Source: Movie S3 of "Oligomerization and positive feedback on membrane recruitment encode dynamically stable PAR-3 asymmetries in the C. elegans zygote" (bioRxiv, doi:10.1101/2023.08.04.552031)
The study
The authors use single-molecule imaging, particle tracking and modelling to ask how the polarity scaffold protein PAR-3, which binds the membrane and forms oligomers, becomes and stays distributed along the cell surface of the one-cell embryo.

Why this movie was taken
It is fast imaging for tracking individual PAR-3 speckles and measuring how long they stay on the membrane. A single greyscale panel shows one embryo in maintenance phase (mitosis), with PAR-3 tagged at its own gene with mNeonGreen; bright spots are PAR-3 at the cell surface, and spot brightness is used to estimate the number of subunits. Myosin II heavy chain (NMY-2) is depleted by RNAi to remove contractility and cortical flow. Near-TIRF illumination, continuous streaming; playback is real time (1:1). The printed clock runs from 00:00 to 06:38 "sec", read here as 6.38 s over 200 frames (about 32 ms per frame); the methods give 50 ms exposures, so the interval is not certain. No scale bar is visible; the file does not label anterior and posterior.

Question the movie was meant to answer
How long do individual PAR-3 speckles remain at the membrane, and is this related to their brightness?

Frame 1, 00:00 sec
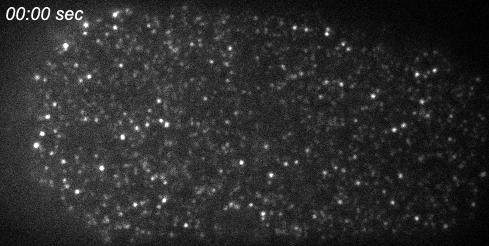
The zygote carries PAR-3 on the inner face of its plasma membrane, where the scaffold exchanges with a cytoplasmic pool. PAR-3 binds membrane lipids and self-associates through its N-terminal oligomerization domain, so each speckle is a cluster of one to several subunits. In other work, a larger oligomer, with more membrane contacts, lets go more slowly. Normally actomyosin flow during establishment carries these clusters anteriorly, while posterior PAR-1 phosphorylates PAR-3 and opposes its oligomerization and membrane association; in maintenance phase the asymmetry must persist despite turnover. Depleting NMY-2 removes flow, so a speckle's disappearance should mainly reflect dissociation, along with bleaching, fluorophore blinking or oligomer break-up, rather than transport out of view.

At the start, roughly 700 detectable PAR-3 puncta cover the visible cortex, with no cleared domain, as might be expected if flow never swept them to one side. Bright clusters look commoner toward the rounded end, but speckle brightness falls away from it in parallel with the background haze, so uneven illumination could account for the gradient and the poles cannot be assigned. Many dim speckles, probably monomers or small oligomers, surround a minority of much brighter ones, the top tenth being more than three times the median, so cluster size probably varies widely within this one cell. The very brightest saturate the display, which hides how large they are, and a few may be unresolved neighbours. One frame cannot show lifetimes; the test is whether bright speckles outlast dim ones.

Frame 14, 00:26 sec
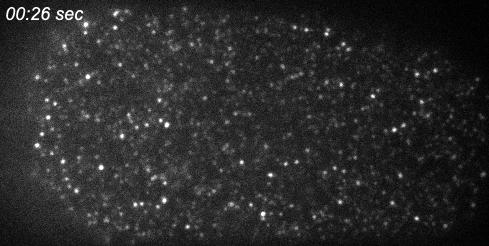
Over these 13 frames (0.4–0.65 s, depending on the frame interval) the larger PAR-3 clusters keep their hold on the membrane while the dim population reshuffles around them. Essentially all of the sixty or so brightest speckles are found again at nearly fixed positions, against about two-thirds of the dim ones. That fits small oligomers unbinding or diffusing faster, but dim spots also drop below detection more easily, so the contrast is not yet a lifetime measurement.

Brightness is not permanent. One bright cluster near the rounded end stays in place but fades markedly, probably through subunit loss or bleaching, though separating neighbours or a small focus shift could contribute. Nearby, a speckle barely detectable at the start appears partway through and persists, consistent with PAR-3 binding from the cytoplasm. The slight overall dimming suggests that bleaching has begun.

No collective drift is visible, as expected without NMY-2, but even normal cortical flow would move clusters very little in this time.

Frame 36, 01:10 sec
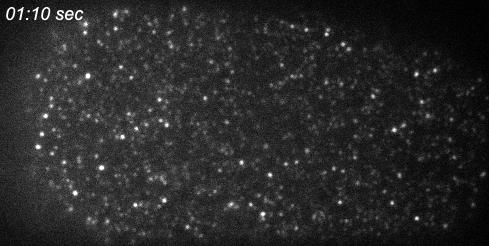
Over these 22 frames (about 0.7–1.1 s), the brightest PAR-3 clusters stay attached to the membrane while the population around them keeps turning over, so the previous pattern now holds over a longer time. Attachment does not preserve brightness, though. One of the brightest clusters, inland from the rounded end, fades progressively in place, and several others dim without leaving. Fading in place probably reflects subunit loss or bleaching, which this movie alone cannot separate. Another speckle beside a persistent cluster disappears with no obvious gain in its neighbour's brightness, which favours unbinding or bleaching over fusion. Elsewhere a faint spot becomes distinct midway and persists, perhaps through new binding.

Two moderate speckles at the rounded margin shift relative to each other, approach and stay resolved, while nearby clusters creep in different directions. Such uncoordinated motion suggests slow lateral diffusion or local membrane movement rather than cortical flow, though the interval remains too short to exclude slow flow.

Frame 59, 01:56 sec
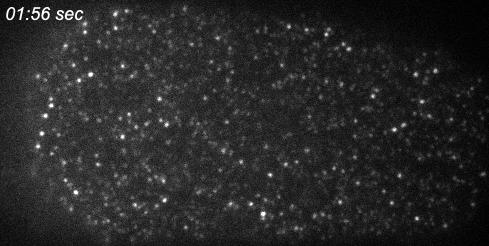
PAR-3 clusters of similar starting brightness are now taking different paths. Two of the brightest near the rounded end both stay trackable on the membrane for these 23 frames (0.8–1.15 s), but one keeps its signal while the other dims gradually to about half. Bleaching should affect similar neighbours about equally on average, so the contrast leans toward gradual subunit loss from the fading oligomer. Chance bleaching or a local change in distance from the cover glass remains possible.

Gain also occurs. The inner member of the marginal pair brightens early and stays bright without fusing with its partner, and a faint speckle beside the steady bright cluster more than doubles late. Bleaching cannot explain gains. Subunit addition or binding of unresolved neighbours could, but so could recovery from a dark state, because mNeonGreen switches between bright and dark states [PMC6031688]. A diffuse patch also sharpens into a persistent speckle, probably by new binding or slower diffusion.

The two bright clusters creep in diverging directions, again without collective flow. Initial brightness therefore predicts lifetime only loosely, since oligomer size may itself change.

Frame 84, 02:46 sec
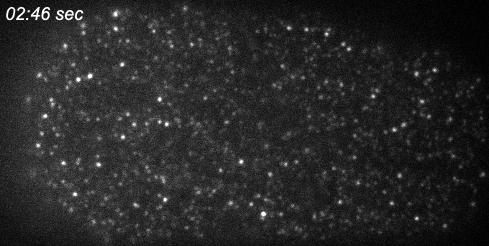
Individual PAR-3 clusters keep changing brightness in both directions while attached, so loss and possible recruitment seem to run side by side on the same patch of membrane. Along the rounded margin, one bright cluster fades over roughly the second half of these 25 frames (0.8–1.25 s) and another fades early, both without leaving, while a cluster lying between them stays bright. That contrast argues against a simple regional focus shift and fits independent subunit loss or bleaching.

A little farther inland, a faint speckle strengthens early, and a second rises later after a brief dip; both remain brighter to the end. Bleaching cannot produce these gains. Subunits probably joined from the cytoplasm or nearby membrane, though overlap with an unresolved neighbour or fluorophores returning from a dark state is possible. A moderate speckle near the margin meanwhile fades almost to background, perhaps by unbinding.

Several of the brightest clusters remain nearly in place and bright, still without collective drift. Long attachment therefore continues to accompany large clusters, but brightness at one moment does not fix a cluster's later size.

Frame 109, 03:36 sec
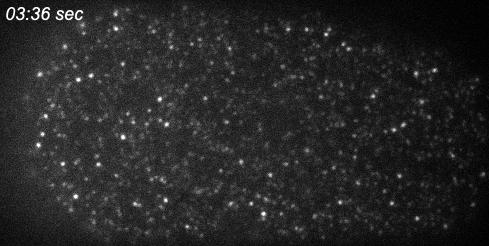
PAR-3 clusters continue to lose and gain brightness without leaving the membrane over these 25 frames (0.8–1.25 s), and one now does both. Near the rounded end, a bright cluster loses about a fifth to a quarter of its signal, stays low for much of the interval, then climbs above its earlier level while creeping a short distance. Bleaching alone cannot explain that recovery. Loss followed by recruitment of subunits is possible, as are fluorophores returning from a dark state or a small change in distance from the cover glass.

The brightest cluster, along one flank, holds its intensity for about half the interval, then dims in place by roughly a fifth; another nearer mid-cell loses about a quarter over a similar period. Both remain among the brighter clusters, so this is erosion rather than release. Meanwhile, a marginal cluster strengthens early and ends brighter than it began, and a previously faint speckle farther inland becomes distinct midway and persists, probably through recruitment or new binding. No collective drift appears.

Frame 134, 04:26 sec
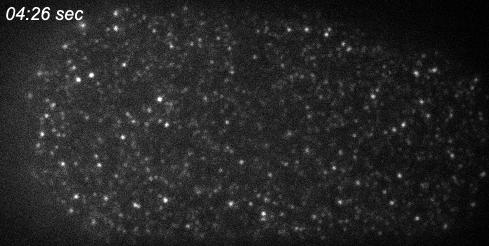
PAR-3 clusters can lose much of their signal while still attached, some smoothly and some in a step. At the rounded margin, one of the brightest clusters fades progressively across these 25 frames to about a third of its starting signal. A second bright marginal cluster, closer to one flank, holds for about the first nine frames, then loses roughly 40% within three or four frames and stays at that lower level. Smooth decline fits subunits leaving or bleaching one by one; a sudden drop fits part of an oligomer detaching, or several fluorophores going dark by chance. The immediate neighbour of the first also dims by more than a third mid-interval, then regains its brightness, so local membrane lifting may contribute, although none of these spots blurs as it dims.

Inland, another of the brightest clusters stays attached, bright and almost stationary throughout, while one nearer the margin only weakens. The dim speckles remain about as numerous as before, while the brightest class continues to thin. Clusters are therefore being worn down in brightness, by bleaching and perhaps subunit loss, rather than the membrane emptying. Positions still show no collective drift. Brightness favours persistence without guaranteeing it.

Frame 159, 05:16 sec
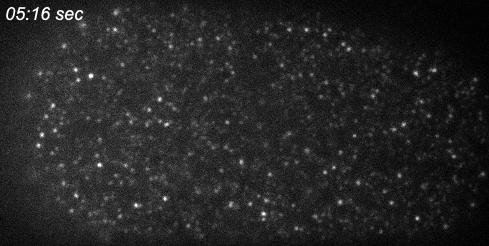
PAR-3 clusters close together are again following separate courses over these 25 frames, and one loss is being reversed. The marginal cluster that had faded to a third of its signal roughly doubles by the end, at the same site. It had therefore not simply detached or bleached; regained subunits, fluorophores leaving a dark state, or the membrane returning toward the cover glass could each restore it.

Inland from the rounded end, one of the brightest clusters loses more than half its signal within about ten frames and is close to background by the end, the clearest near-complete loss so far. A second falls to about half by the twelfth frame and then partly recovers. A cluster lying between them instead brightens by mid-interval and stays brighter. A shared focus shift or bleaching cannot explain that opposite behaviour; release or break-up of the first oligomer, and subunit recruitment to the middle one, probably can.

In the bright pair nearer one flank, one cluster stays strong and nearly stationary while its partner fades in place by almost half. A speckle beside it strengthens as that fading begins. Because the spots remain resolved, recruitment from the cytoplasm seems likelier than direct transfer, which cannot be excluded. No collective drift appears.

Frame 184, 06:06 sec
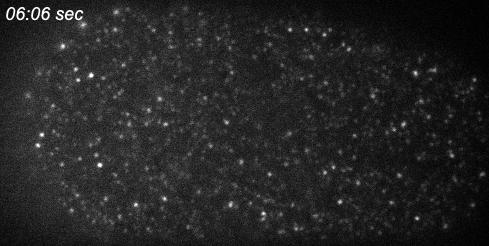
PAR-3 clusters keep moving up and down in brightness independently, so present brightness is not a fixed property. The marginal cluster that began recovering in the last interval continues to rise until it matches its level before the fade, then slips back a little, while the neighbour it is paired with changes far less. That difference makes a shared change in height less likely and leaves subunit recruitment or fluorophore recovery.

Inland from the rounded end, one bright cluster rises only slightly to mid-interval, then drops by about a quarter in the last few frames, to below its starting level. Subunit loss or bleaching could explain the fall; the rise is too small to count as clear growth.

The steady cluster near the flank and another inland stay bright and almost stationary for all 25 frames. Meanwhile two moderate clusters at the margin lose nearly half their signal, probably by subunit loss or bleaching.

Closer to that flank, a moderate cluster gains about 60% from mid-interval and stays bright. A diffuse neighbour strengthens as well, so the membrane there may have moved nearer the cover glass, although recruitment also fits. Positions still show no collective drift, so turnover and exchange, not transport, appear to be reshaping the pattern.

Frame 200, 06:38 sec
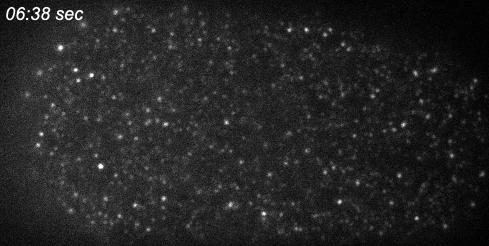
PAR-3 is still being lost and gained at individual clusters as the recording ends. Near the rounded end, a cluster at one flank gains about 40% by mid-interval and stays brighter while creeping a short distance along the membrane. A more diffuse cluster next to it along the margin ends dimmer, which makes a shared focus change less likely and favours subunit recruitment to the first and loss or bleaching in the second. The marginal pair weakens too, one member gradually by about a quarter and the other mainly in the last few frames, yet both remain attached.

The brightest inland cluster keeps or slightly raises its intensity and moves only slightly. The steady cluster near the flank also persists, though it is dimmer in the last frame. Over the whole recording the long-lived clusters show no net shift, less than 0.1% of the visible cell length on average. Flow at the roughly 0.1 µm/s reported in zygotes [PMC10238861] would have carried them about 0.7–1 µm, 1.5–2% of a 50 µm cell, so advection is effectively absent.

Overall, bright PAR-3 clusters tend to stay bound longer, consistent with oligomerization stabilizing attachment, but their brightness is not fixed. Those still present give only minimum lifetimes, because the recording stops after about 6.6–10 s, and bleaching shortens the rest.

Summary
PAR-3 oligomerizes and binds the inner face of the zygote's plasma membrane, exchanging with a cytoplasmic pool. Here, with NMY-2 depleted, clusters show no collective drift, so local binding, loss and slow individual movement shape the pattern. At 00:00, PAR-3 covers the visible cortex as many dim speckles and a few bright ones, with no cleared domain; the brighter rounded end may reflect only illumination. By 01:10, nearly all the brightest clusters remain matchable while the dim population has partly reshuffled. From 01:56 to 03:36, attached clusters lose and gain signal independently. From 03:36 to 04:26 a bright marginal cluster fades to a third, then regains its earlier level by about 06:00; between 04:26 and 05:16 one inland cluster falls almost to background. By 06:38 the brightest class has thinned by more than half, whereas dim speckles are about as numerous as at the start, as expected if bleaching and subunit loss wear clusters down. The clock suggests about 6.6 s if its last field counts sixtieths, or 10 s at 50 ms per frame.

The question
Partly. Over the first 13 frames (00:00 to 00:26, 0.4–0.65 s) essentially all of the brightest speckles are found again, against about two-thirds of the dim ones. Of 64 clusters bright at 00:00, 58 can be followed to 06:38, so most last at least the whole recording, although their median signal falls to about half. Brightness therefore favours persistence. It is not a guarantee: one of the brightest clusters was almost lost between 04:26 and 05:16. Dim spots drop below detection more easily, bleaching shortens apparent lifetimes, surviving clusters give only minimum values, and the frame interval is uncertain. Tracking with bleaching correction is needed for actual lifetimes and their dependence on size.

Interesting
1. Large losses of signal can be reversed in place. Near one flank, a continuously tracked cluster falls to under half by 01:10 and is back near its starting brightness at 06:38; the marginal cluster and an inland one also fade and recover. Neighbours do not change together and fading spots do not blur, which argues against focus. Attached oligomers may exchange subunits, or mNeonGreen may blink [PMC6031688]. Recovery: fairly sure; cause: unsure. An mNeonGreen oligomer of fixed size on the membrane would measure blinking; two-colour PAR-3 tagging and an oligomerization mutant would test recruitment.

2. Abrupt, near-complete loss of a bright cluster is rare. Only one loses more than half its signal within ten frames (04:26–05:16) while its neighbour brightens, and about half its signal later returns at the same place. This could be release followed by rebinding, break-up and regrowth, or a long dark state. Sure of the loss, unsure of its cause. Lower laser power, step analysis and altered PAR-1 activity could separate these.

3. Long-lived clusters barely move, typically shifting by about a quarter of a percent of the visible cell length, in differing directions, with no evident dependence on brightness. They may be slow because of oligomer size, or held by cortical actin that remains without NMY-2; earlier work found that PAR-3 moves more freely when actin is depolymerized [cited in PMC10238861]. Fairly sure of the immobility, unsure why. Mean-square displacement against brightness, including the dim speckles and with and without actin depolymerization, would test this.

